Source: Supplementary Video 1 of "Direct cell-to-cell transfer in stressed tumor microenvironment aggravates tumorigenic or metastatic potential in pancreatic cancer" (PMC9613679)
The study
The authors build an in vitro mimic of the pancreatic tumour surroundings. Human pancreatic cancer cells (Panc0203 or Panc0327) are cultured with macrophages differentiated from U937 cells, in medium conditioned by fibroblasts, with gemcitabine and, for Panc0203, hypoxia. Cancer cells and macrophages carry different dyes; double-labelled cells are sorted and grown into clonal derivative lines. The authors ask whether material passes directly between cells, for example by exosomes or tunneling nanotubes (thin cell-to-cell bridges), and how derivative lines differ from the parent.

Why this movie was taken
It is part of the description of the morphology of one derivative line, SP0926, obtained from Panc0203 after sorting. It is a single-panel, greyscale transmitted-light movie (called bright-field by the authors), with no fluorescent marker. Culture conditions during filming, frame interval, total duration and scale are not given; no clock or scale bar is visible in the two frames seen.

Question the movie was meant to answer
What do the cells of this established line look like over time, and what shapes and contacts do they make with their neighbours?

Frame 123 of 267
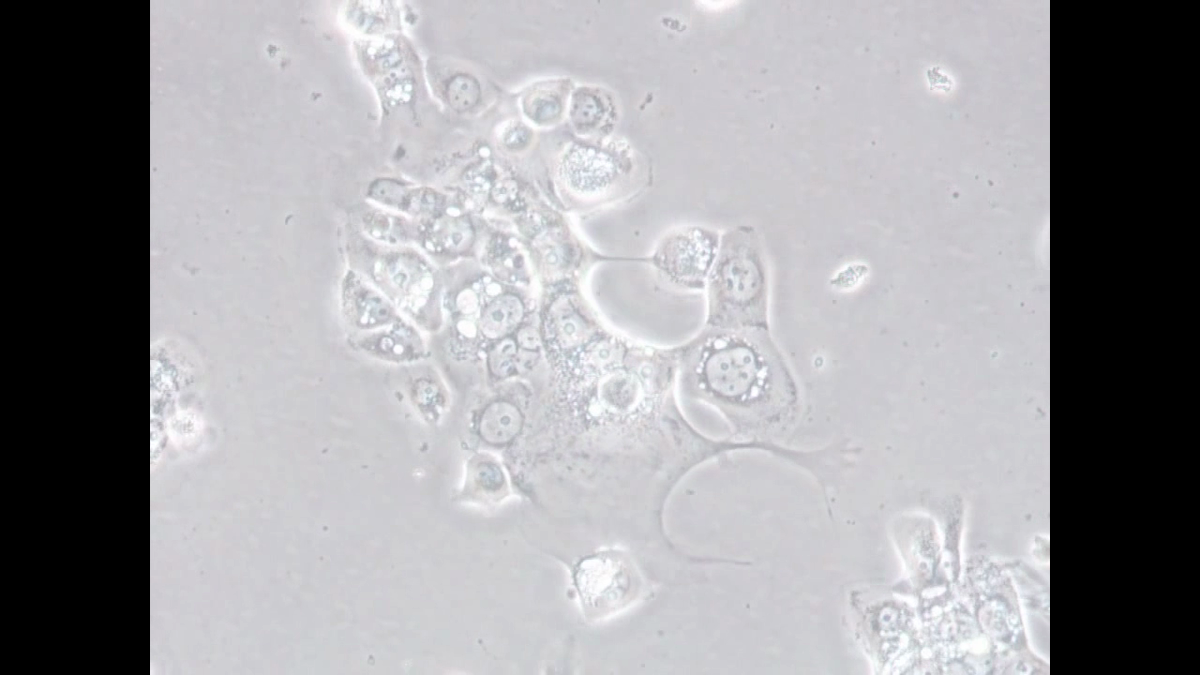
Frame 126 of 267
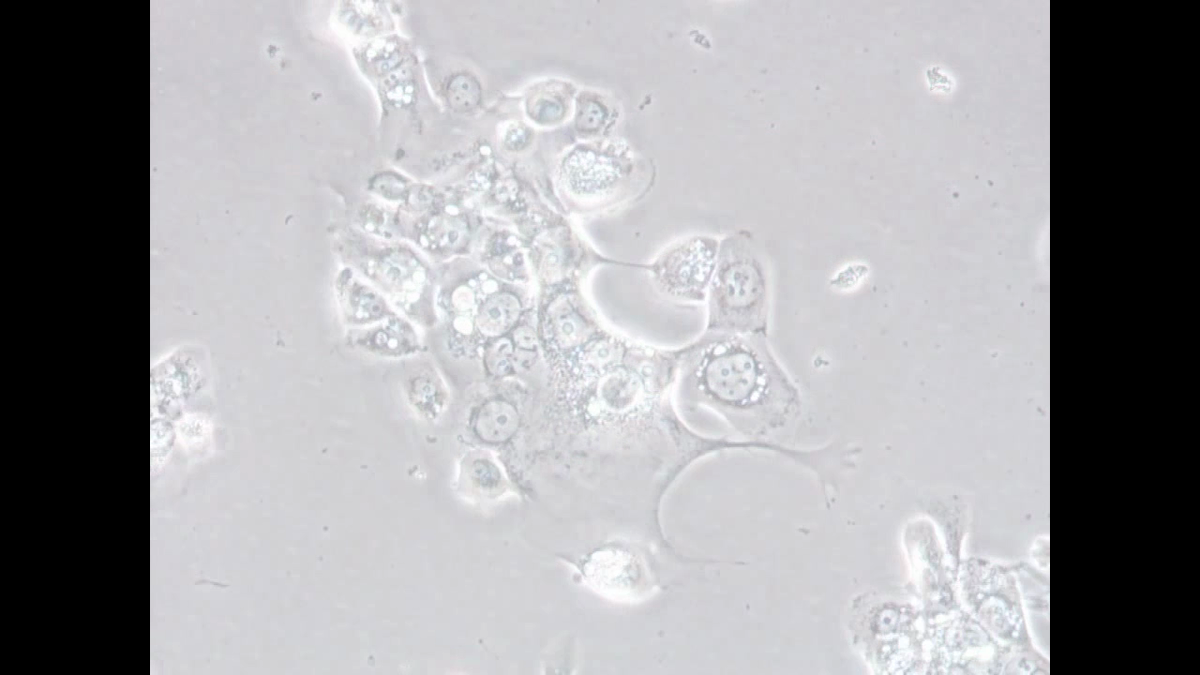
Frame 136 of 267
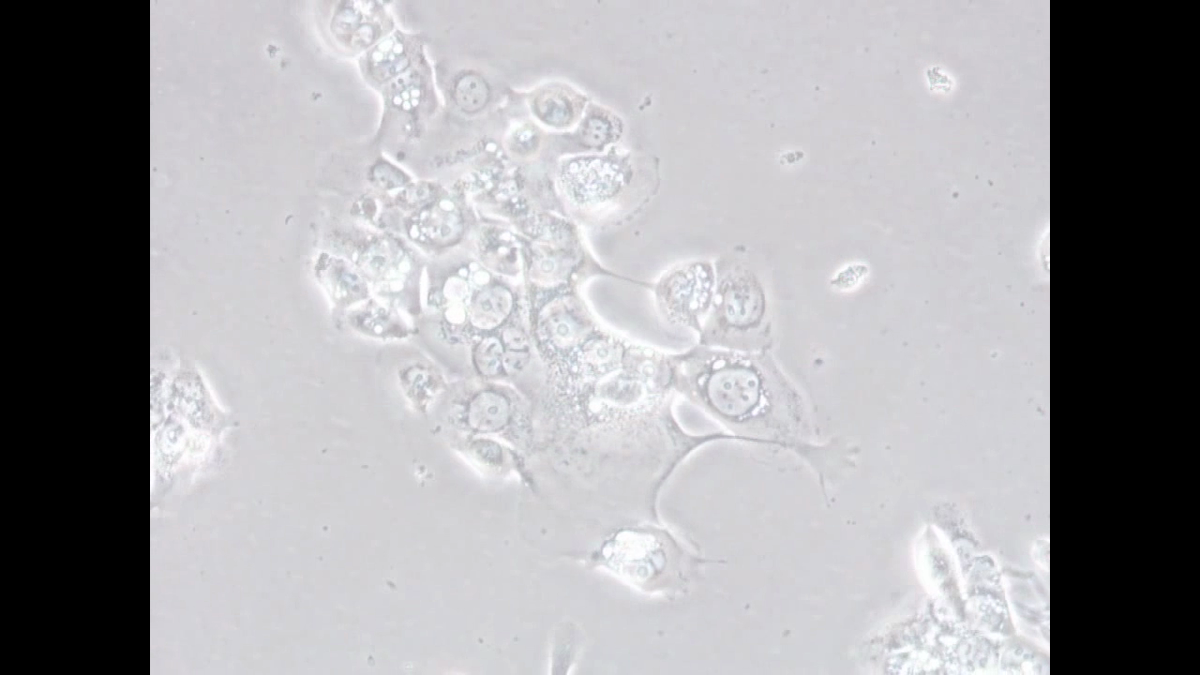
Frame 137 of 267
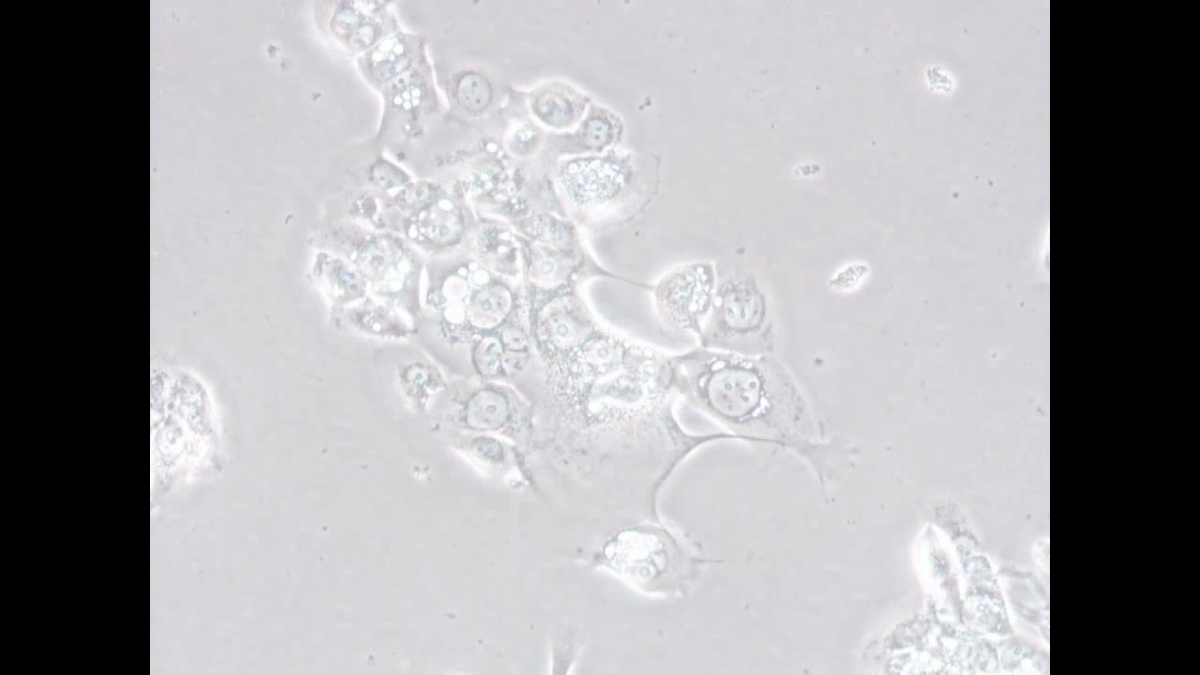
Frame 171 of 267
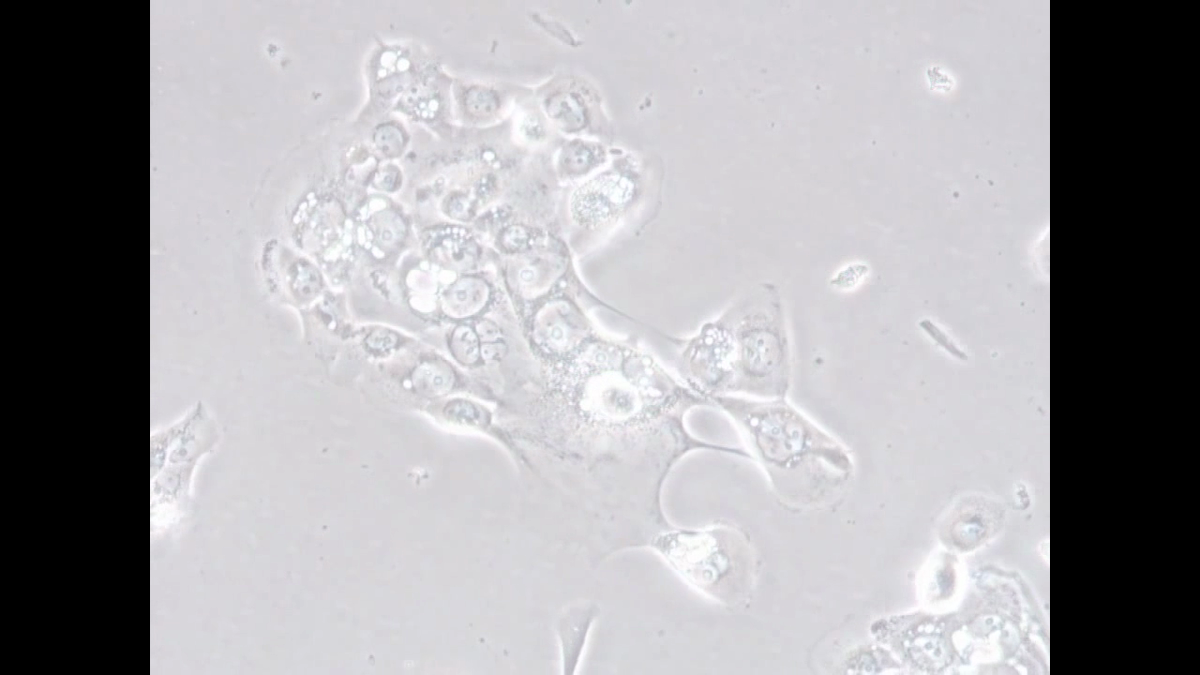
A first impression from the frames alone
A lasting bridge seems to form when a cell crawls along a neighbour's anchored process, not by pulling a broad contact apart. Seen: at 107-126 the giant cell has a taut cord ending in a branched, finger-like foot on the dish, below the droplet-ringed cell. By 136-145 that cell's tip reaches the foot and its lamella lies along the cord. From about 145 the dark cord line runs into the cell's underside, and a line stays in the same relation through 168-244. Once the cell's broad neck to the vesicle-filled cell thins and breaks (243 to soon after 247), a thread from the giant-cell side remains attached at 267. Inference: this final thread is the old cord, overrun and adopted. That would be a third way to a thin intercellular bridge, besides outgrowth and separation of touching cells, and it would mimic a nanotube in a snapshot. The earlier notes recorded the surviving thread but not this origin.

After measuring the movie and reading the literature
Crawling cell adopts neighbour's anchored strand as bridge
In one tracked event in a pancreatic cancer movie, a cell crawls over the stuck-down strand of a shrinking giant neighbour, and that strand's visible part later remains as the thin thread between the two cells.

First, the limits: one event was tracked, in one unlabelled field without scale or clock. Ownership, attachment and open ends could not be tested.

A thin thread joining two cells in a still is usually read as a tunneling nanotube, either grown out or drawn out as touching cells part. Here the history of one such thread can be followed. At frames 60-84 the giant multinucleate cell's region carries a thin lamella. As it withdraws, two concave margins close on a strip held to the dish by finger-like toes. The strip thins from about 10 pixels at 112-115 to 3-4 by 123-125. Only then, at 134-147, does the droplet-ringed cell spread along it and over the toes, with the dark line visible under its lamella. After about 152 the covered part is hidden. The exposed root does not disappear: forward and backward tracking at x=725 agree for 120-243, and tracking back from the last frame at x=735 reaches 120. It moves at most 3 pixels across probable restarts. The method reports a real loss, that of the lower thread at 247.

Against this, a stricter contrast score lost the cord at x=735 during 142-147 and at x=725 around 244-251, and columns nearer the cell could not be followed through the overrun. The far end may thus be the neighbour's own membrane.

When the neck breaks, a new separation thread appears at 245-248 and is gone by 249, while the older cord persists to 267. Late on the cord points away from the old foot, but by only 15-30 pixels at 176-206 and about 20 at 242, so passive overlap with a bend is not excluded.

Two other cells seem, by eye, to do likewise. Neither thread lasts, so a lasting bridge is 1 of 3, and the lower one lengthens like an ordinary separation thread. The droplet-ringed cell already touched the lamella from about 112. A variant of dislodgement is therefore the safer label than a third route.

The paper titles the movie spontaneous TNT formation and uses it for morphology. The nearest report describes docking of protrusions, then stretching; reviews give two routes, and one already warns that shape cannot separate nanotubes from retraction fibres. What is left as new is one followed case of a neighbour overrunning an anchored strand that then remains as the thread.

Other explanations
1. The cord vanishes and the droplet-ringed cell spins a new thread. Against: continuous root track and kymographs. For: halo gaps at 142-147 and the hidden part after 152. About 10% for the whole thread, about 30% for its far end.
2. Ordinary dislodgement, with a pre-thinned process. For: contact from about 112; the lower thread lengthens as its cell walks off. Against for the main event: strand 3-4 px wide before the overrun, while the true separation thread forms elsewhere and breaks. As a classification, about 55-60%.
3. Passive overlap, the thread still running under the cell to the foot. For: the wedge stays put and the line could bend under the cell. Against: the late direction misses the wedge, but by only about 15-30 px at 176-206 and about 20 px at 242. About 25%, not excluded.
4. Outgrowth of a nanotube. Against: margins retract; no advancing tip seen. Under 3%.
5. Splice artefact. Steps across breaks are 3 px or less. Under 3%.
Rivals 2 and 3 overlap with the best explanation, so these do not sum to 100%.

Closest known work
Nearest, opened: PMC9030013: mesothelioma cells; contact, docking of protrusive structures, stretching as cells move apart, breakage. Same: migration makes the bridge from an existing protrusion. Left as new: the protrusion is a dish-anchored retraction strand, thin beforehand and overrun by the neighbour.
Others opened: PMC13237313 and PMC6627088: two modes, outgrowth and drawing apart, the latter says not mutually exclusive. PMC13105407: shape alone cannot separate nanotubes from retraction fibres, so the snapshot warning is already known. PMC7693753: two models; nanotubes between retracting cells fuse laterally. PMC7617726: retraction fibres are anchored, branched tubes; their migrasomes are taken up by recipient cells; no lasting bridge. PMC9806176: urothelial nanotubes, no such origin. All were read by passages, not in full.
Not opened: PMC10711657 (abstract): outgrowth by linear actin.

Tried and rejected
Forward ridge tracking at x=745 drifted into background under the overlying cell's halo, so tracking was repeated at x=725/735 and backwards with a looser contrast score; x=755 was unreliable. Whether the late thread still points at the foot was tested: it misses, by 15-65 px depending on frame, from a short exposed segment. Width is a few pixels at half depth, not a physical diameter. Candidate events 2 and 3 were judged by eye only. Movie 2 could not serve as repeat or control. No parent-line movie exists, so nothing can be said about SP0926 specificity.

